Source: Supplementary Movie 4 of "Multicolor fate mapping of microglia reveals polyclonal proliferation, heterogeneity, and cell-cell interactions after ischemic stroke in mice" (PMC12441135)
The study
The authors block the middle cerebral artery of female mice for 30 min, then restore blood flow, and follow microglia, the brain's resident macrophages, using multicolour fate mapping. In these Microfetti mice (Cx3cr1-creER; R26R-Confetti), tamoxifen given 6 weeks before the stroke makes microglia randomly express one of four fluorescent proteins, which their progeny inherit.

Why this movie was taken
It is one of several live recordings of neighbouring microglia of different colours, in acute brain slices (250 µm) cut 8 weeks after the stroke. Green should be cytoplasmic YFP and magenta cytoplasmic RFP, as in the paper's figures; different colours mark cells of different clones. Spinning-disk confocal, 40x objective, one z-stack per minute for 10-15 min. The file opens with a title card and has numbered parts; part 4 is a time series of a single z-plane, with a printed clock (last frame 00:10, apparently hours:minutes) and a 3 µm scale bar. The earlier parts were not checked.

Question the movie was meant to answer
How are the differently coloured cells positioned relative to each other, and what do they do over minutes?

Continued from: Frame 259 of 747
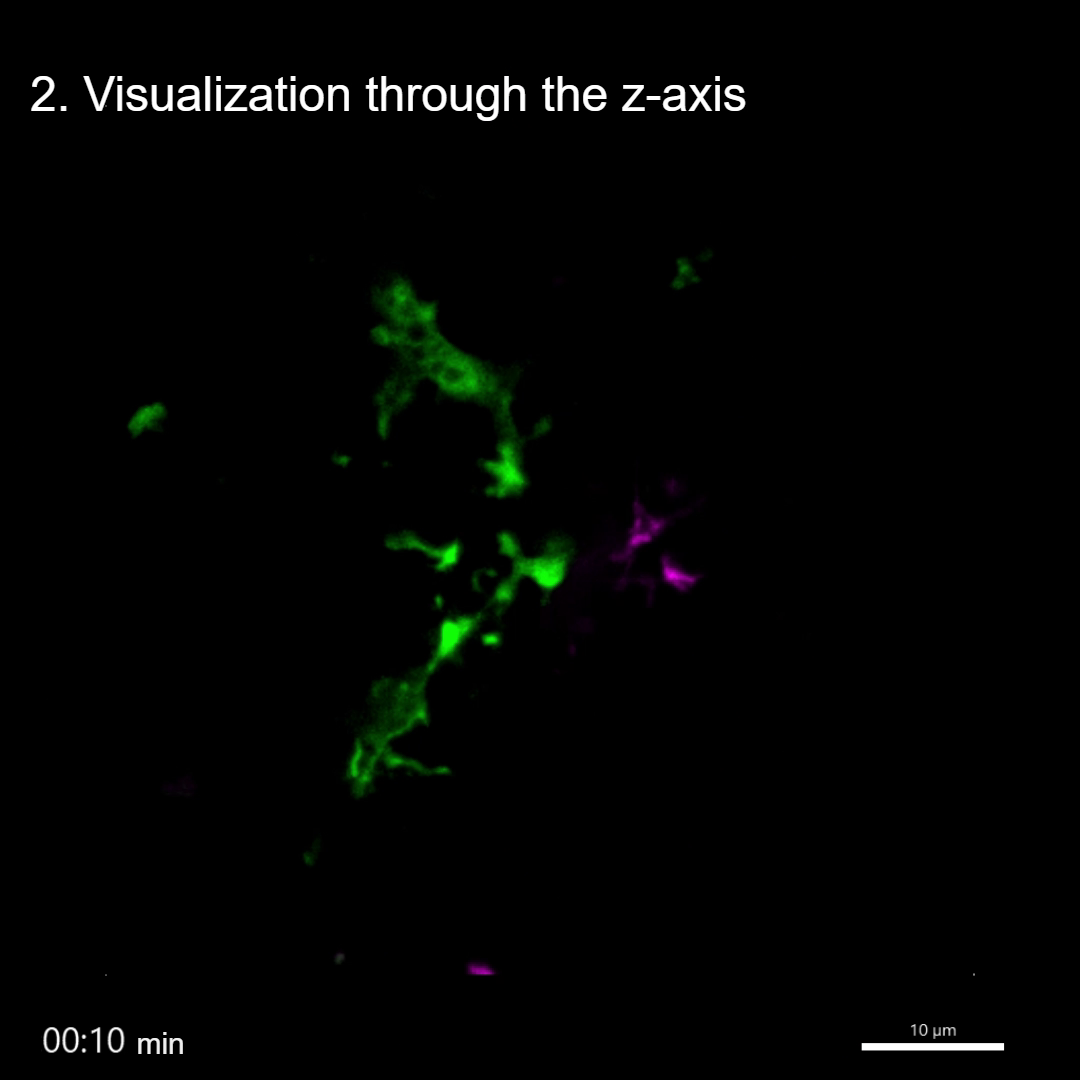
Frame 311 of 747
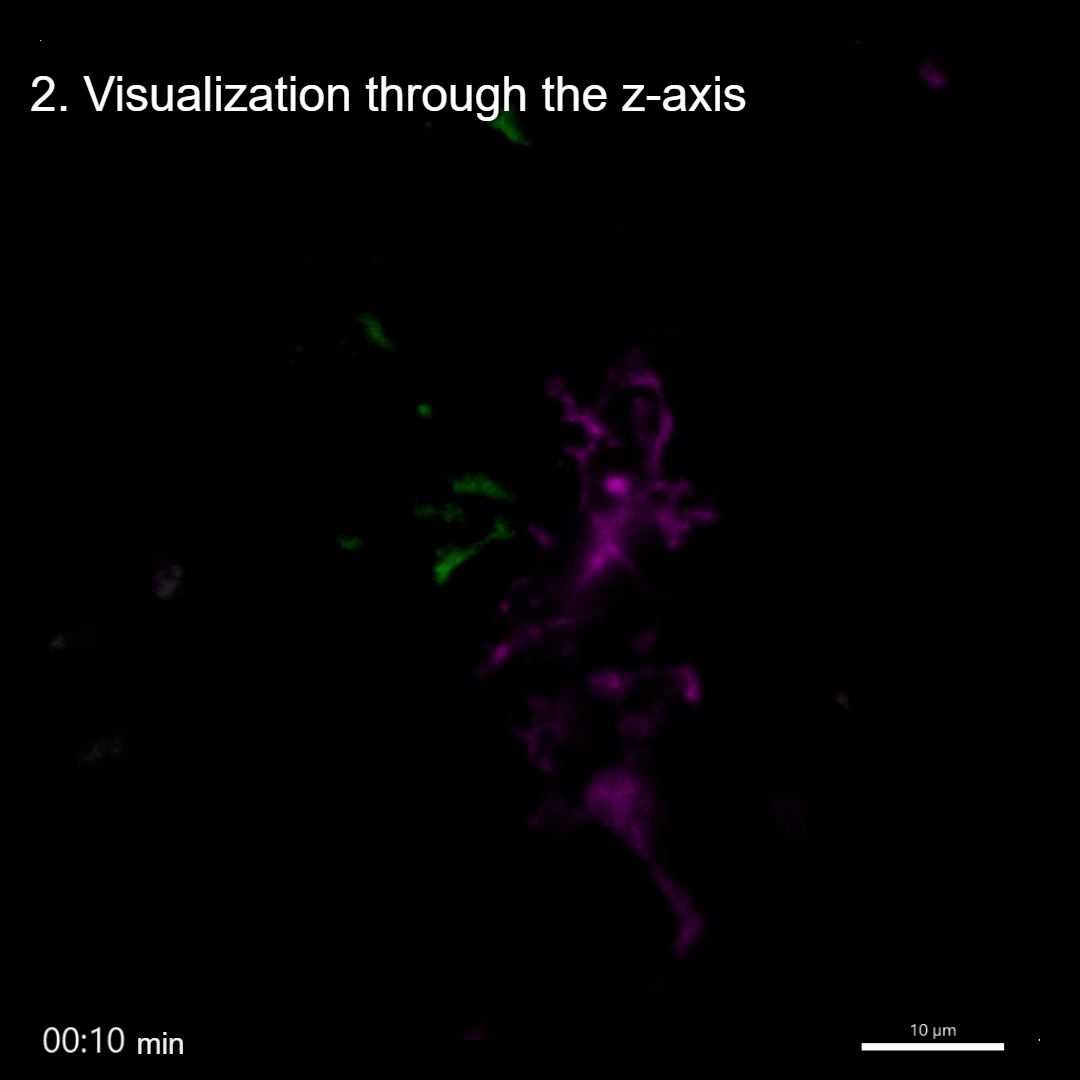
The two clones' cell bodies do lie side by side: deeper in the stack at the same 10-min time point, the YFP body abuts the RFP flank along a front of about 3-4 µm. The YFP body fills out first, the RFP soma then appears against it, and they share several successive sections before YFP fades and the RFP soma continues deeper. The border is fairly straight, and neither body encloses the other, which supports flat apposition of somata that are staggered in depth. This weakens the earlier suspicion that projection alone joined them, although a narrow gap below optical resolution remains possible.

RFP branches run around the YFP body and probably beyond it, so the processes interlock where the bodies do not. The larger YFP cell's central body is solid, so its holes belong mainly to one lobe. At the deepest level another RFP cell body, about 18 µm away, carries a long process. It may be a clonal relative, but shared colour cannot prove it.

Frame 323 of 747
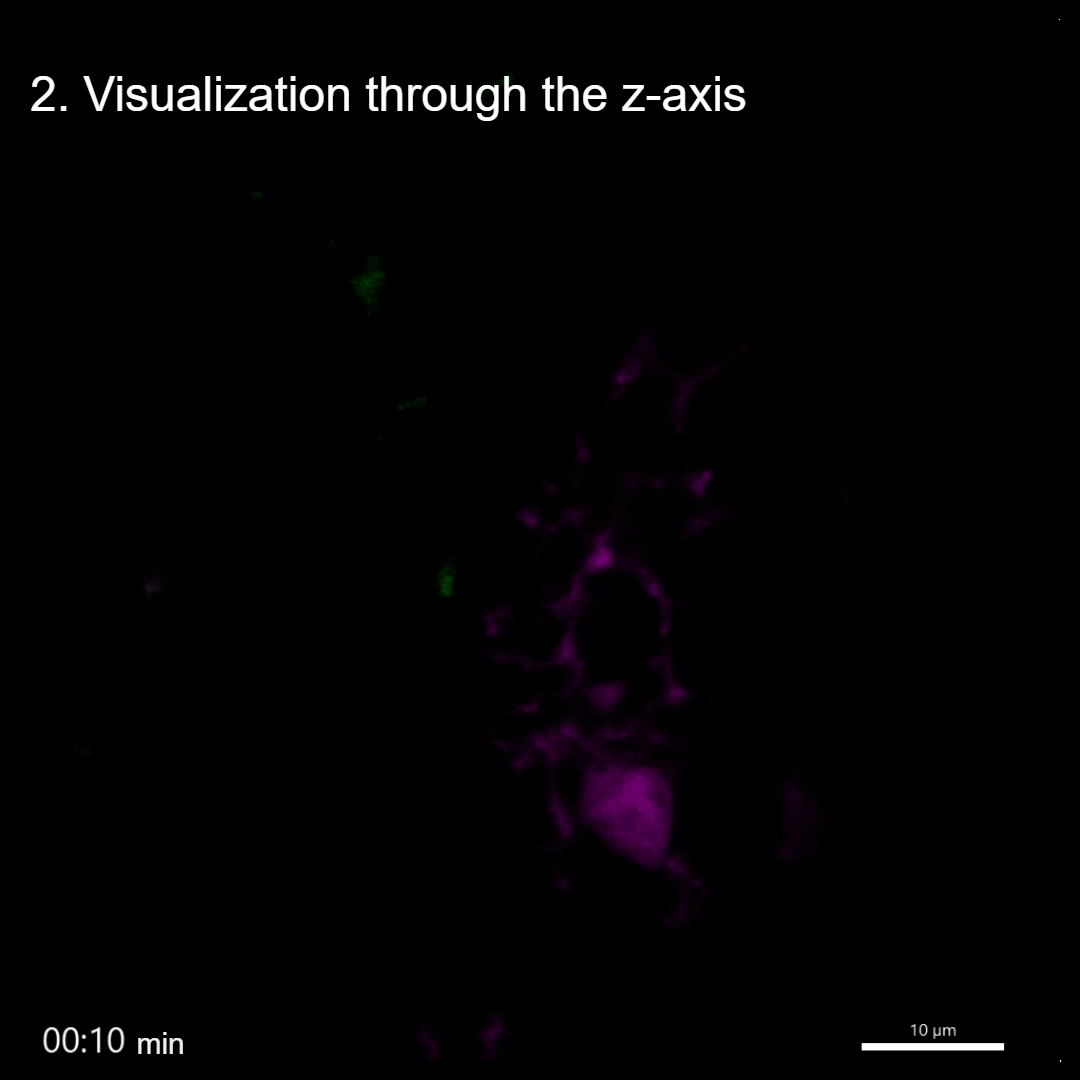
Beneath the contact, the RFP microglia's processes frame an unlabelled space and may wrap a body lying in it. The clock still reads 10 min, so this is architecture through depth, not movement. As the first RFP soma fades out, its underside forms an arch and then, over about four successive sections, a thin, beaded, nearly closed ring around a dark oval about 6 by 9 µm, with short branches pointing outward. A microglia capping a neuronal or glial cell body could look like this, as could processes around a capillary, or less likely a giant phagosome. It could also be ordinary neuropil in the gap between two RFP arbors, since nothing here labels the contents.

The second RFP soma broadens to about 6 µm as its long process leaves the plane. Its branches approach the bottom of the ring, so both RFP cells may contribute to it, but shared label hides their boundary. YFP dwindles to scattered process fragments that do not touch RFP here, which confines the soma-soma contact to the shallower sections.

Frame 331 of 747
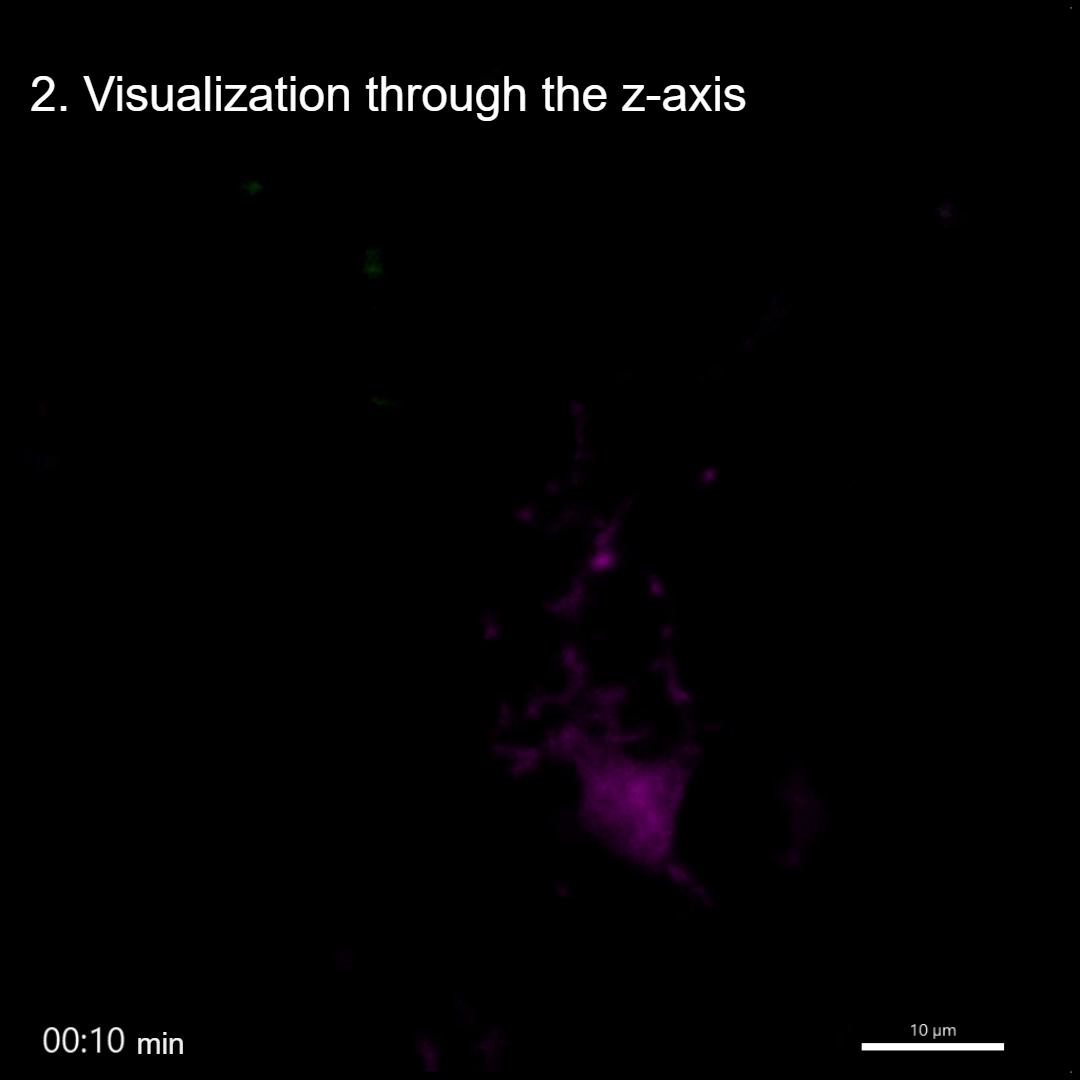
The second RFP microglia now looks like a likely builder of the lower part of the ring around the unlabelled body. A few sections deeper, still at 10 min, its soma widens to 7-8 µm and grows shoulders: one merges into the lacy mesh below the ring, the other comes close to the ring's far-side strand. Since the first RFP soma is gone at this depth, my earlier emphasis on that cell as the wrapper was too strong. The two RFP cells may share the enclosure, although a common label hides where one ends.

The ring itself breaks into beads and opens near its top, but its sides stay about 6 µm apart. That argues against a sealed phagosome and suits loose processes running along a cell body, or along a capillary rising through the slice; neither is labelled. Only faint YFP specks remain, well away from RFP, so no contact between the clones is seen here.

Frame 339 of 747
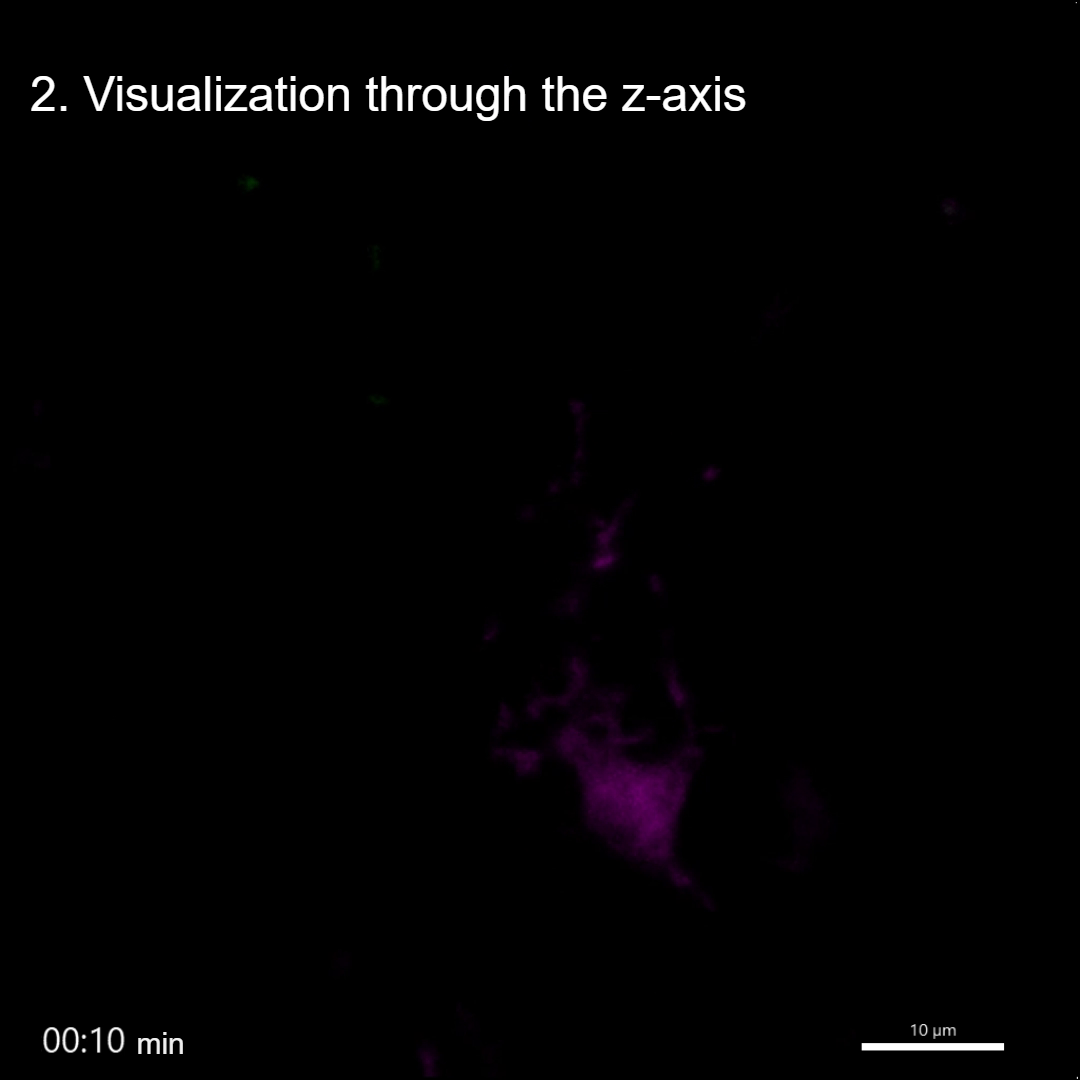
The second RFP microglia appears to send the far-side strand of the enclosure directly from its own body. One or a few sections deeper, still at 10 min, that strand runs down into the soma's shoulder, where earlier I could say only that the two came close. The soma keeps its size and position, and between the strand and the mesh its upper edge is scooped into a smooth bay about 4-5 µm wide. A soft cell body moulded against an unlabelled neighbour would look like this, though the bay could simply be the gap between two branches.

The opposite wall of the ring is fading into separate beads as its processes leave the plane, so the structure is open here, more like a cradle than a closed cup. A hole of 1-2 µm in the mesh persists, probably a loop of processes or a small vacuole. The YFP specks still touch no RFP, so nothing new bears on the contact between clones.

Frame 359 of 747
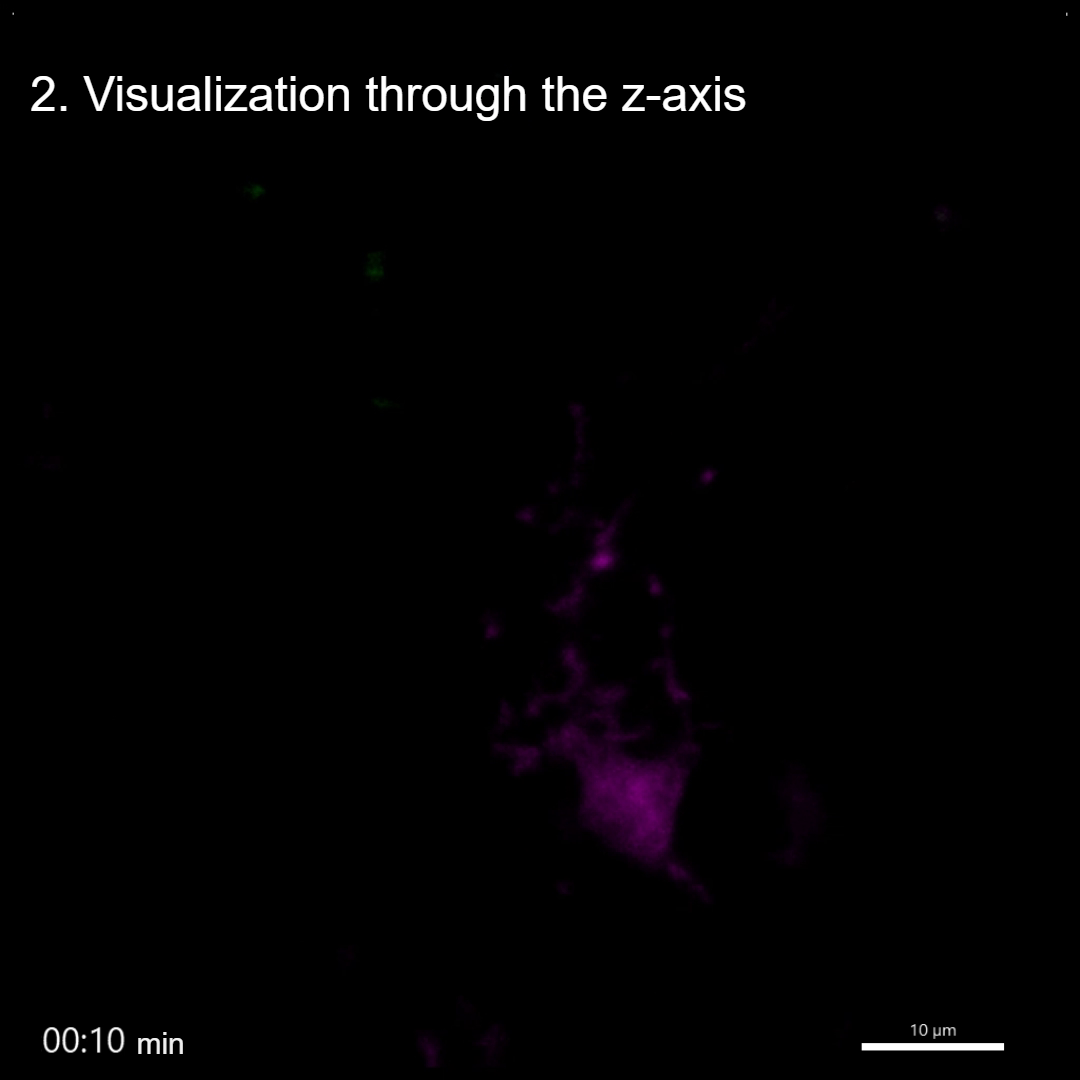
The second RFP microglia does not move over this interval. The clock stays at 10 min, and the view holds one depth for most of the time before stepping by one section. After the step, beads of the enclosure's walls return: the fragments between the bright upper knot and the mesh link up again, and the far-side strand fills in toward the soma. The section repeats the one seen just before the deepest level, so the sweep has reached the bottom of the stack and turned back up.

This RFP soma is therefore still 7-8 µm wide at the deepest recorded level, and the cell probably extends further down. My description of the enclosure as an open cradle applies only to the imaged depth, because processes below could still close beneath the unlabelled space. The YFP fragments, one now brighter, remain apart from RFP.

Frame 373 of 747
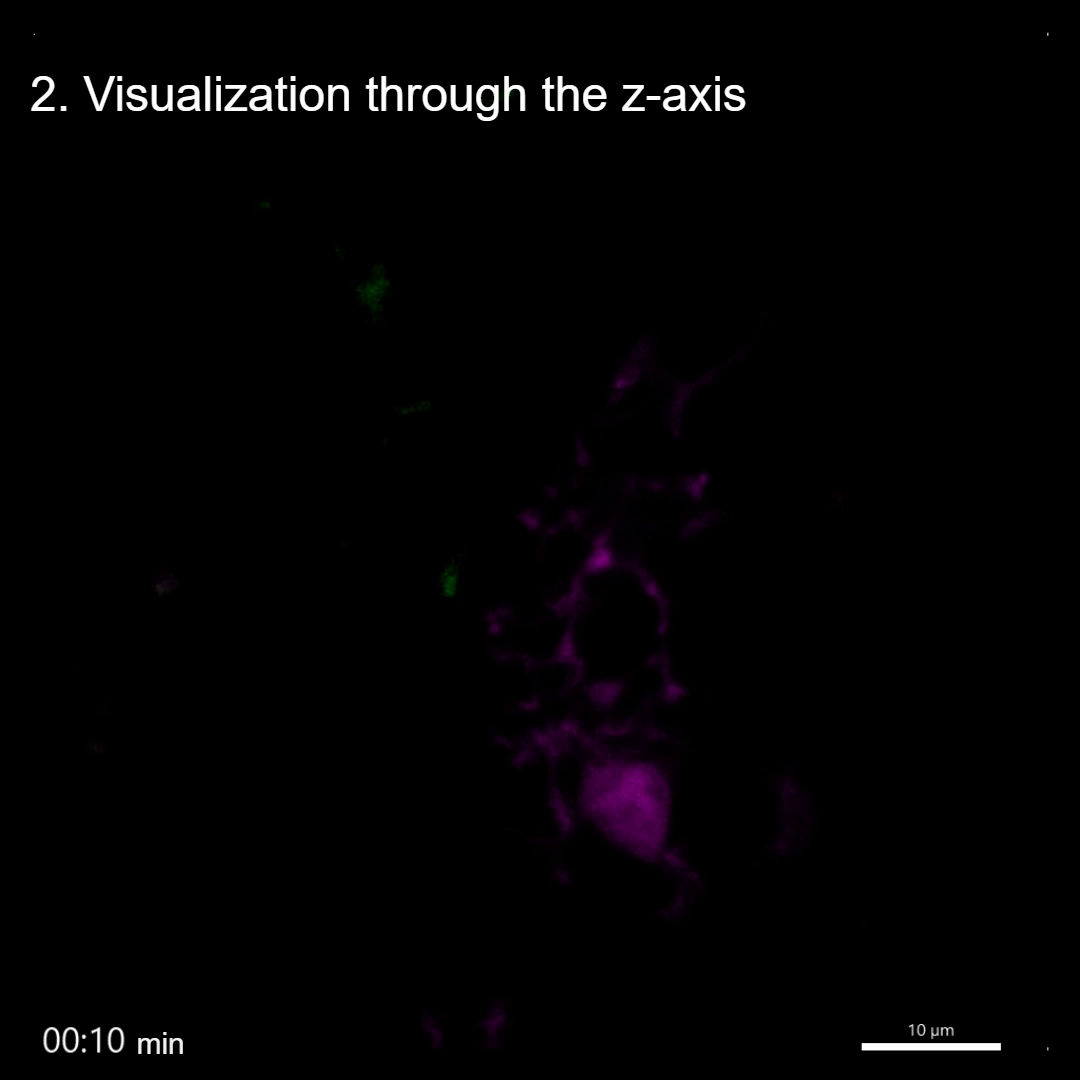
The RFP microglia enclose the unlabelled body more completely at this level than below. The clock still reads 10 min, and the RFP ring reassembles as the second soma shrinks, which confirms that the sweep has turned back toward the clone contact. The bright upper knot now joins the far-side strand through a thin arch, and the beaded walls surround an oval gap about 6 by 8 µm. Its similar width across sections fits processes draped over a cell body or a vessel better than a small phagosome.

The second soma narrows to about 6 µm and rounds off, and the far-side strand ends in a bead short of it, so their link lies mainly in the deeper sections. Beyond the knot, branches probably belonging to the first RFP cell return, supporting a shared enclosure. YFP fragments also reappear, the nearest still 2-3 µm from RFP twigs: the clones come close here but do not visibly touch.

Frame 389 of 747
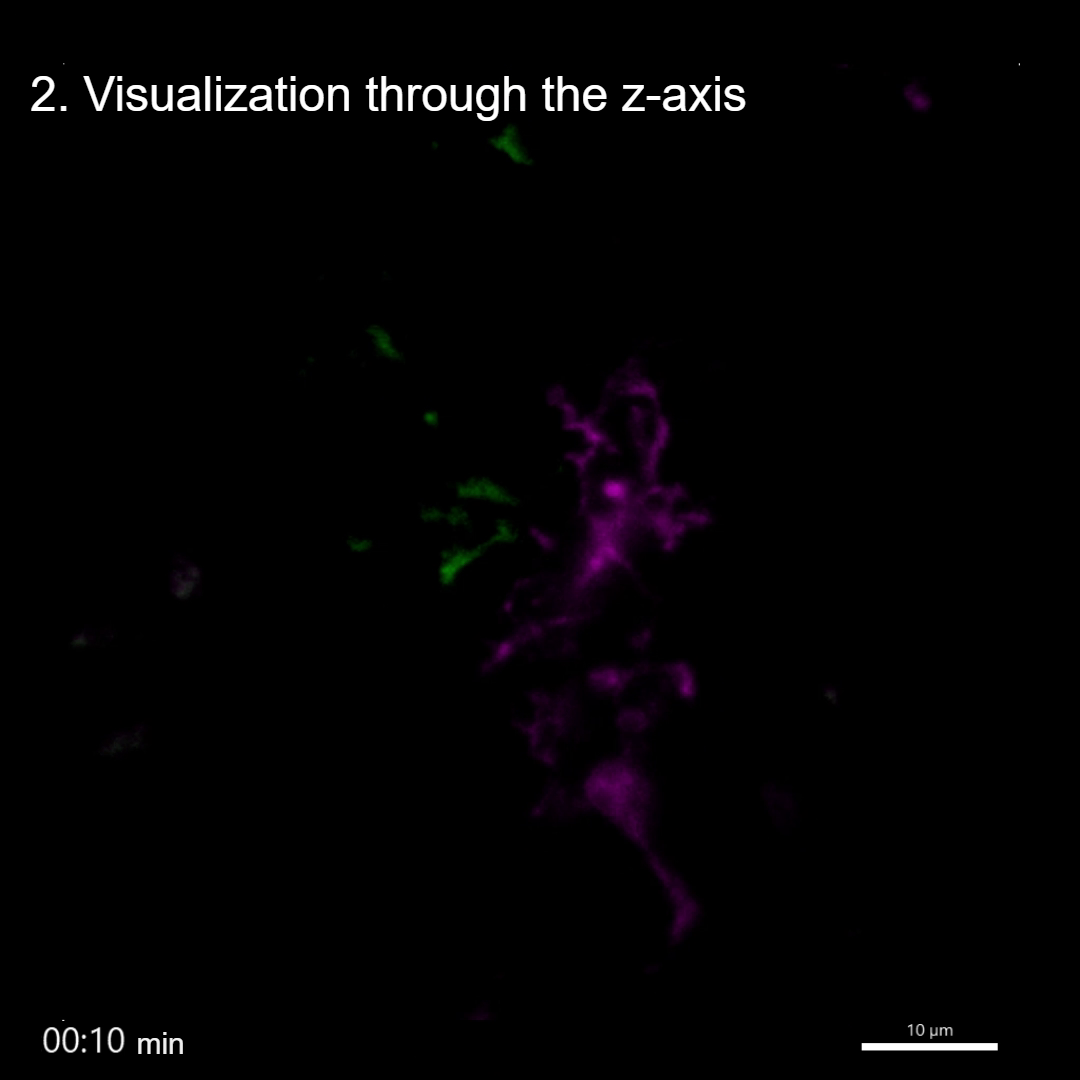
The first RFP microglia appears to form the roof and upper walls of the enclosure directly from its cell body. The clock still reads 10 min, so this is depth, not movement. As the sweep rises toward the clone contact, a haze fills in above the bright knot, then becomes the solid base of this soma, with two limbs splaying from it around the unlabelled space. The far-side limb thins to a trace, while the near-side limb continues into a longer branch. I therefore gave the second RFP cell too much credit earlier: it probably contributes the lower strands, and the gap between the two sets here fits a shared enclosure.

The second soma narrows to 4-5 µm and tapers into its long process, which ends in a small foot. Several YFP processes now converge on the first RFP cell, with one tip about 1 µm from an RFP twig. Processes of the two clones thus nearly meet below the level where their somata touch.

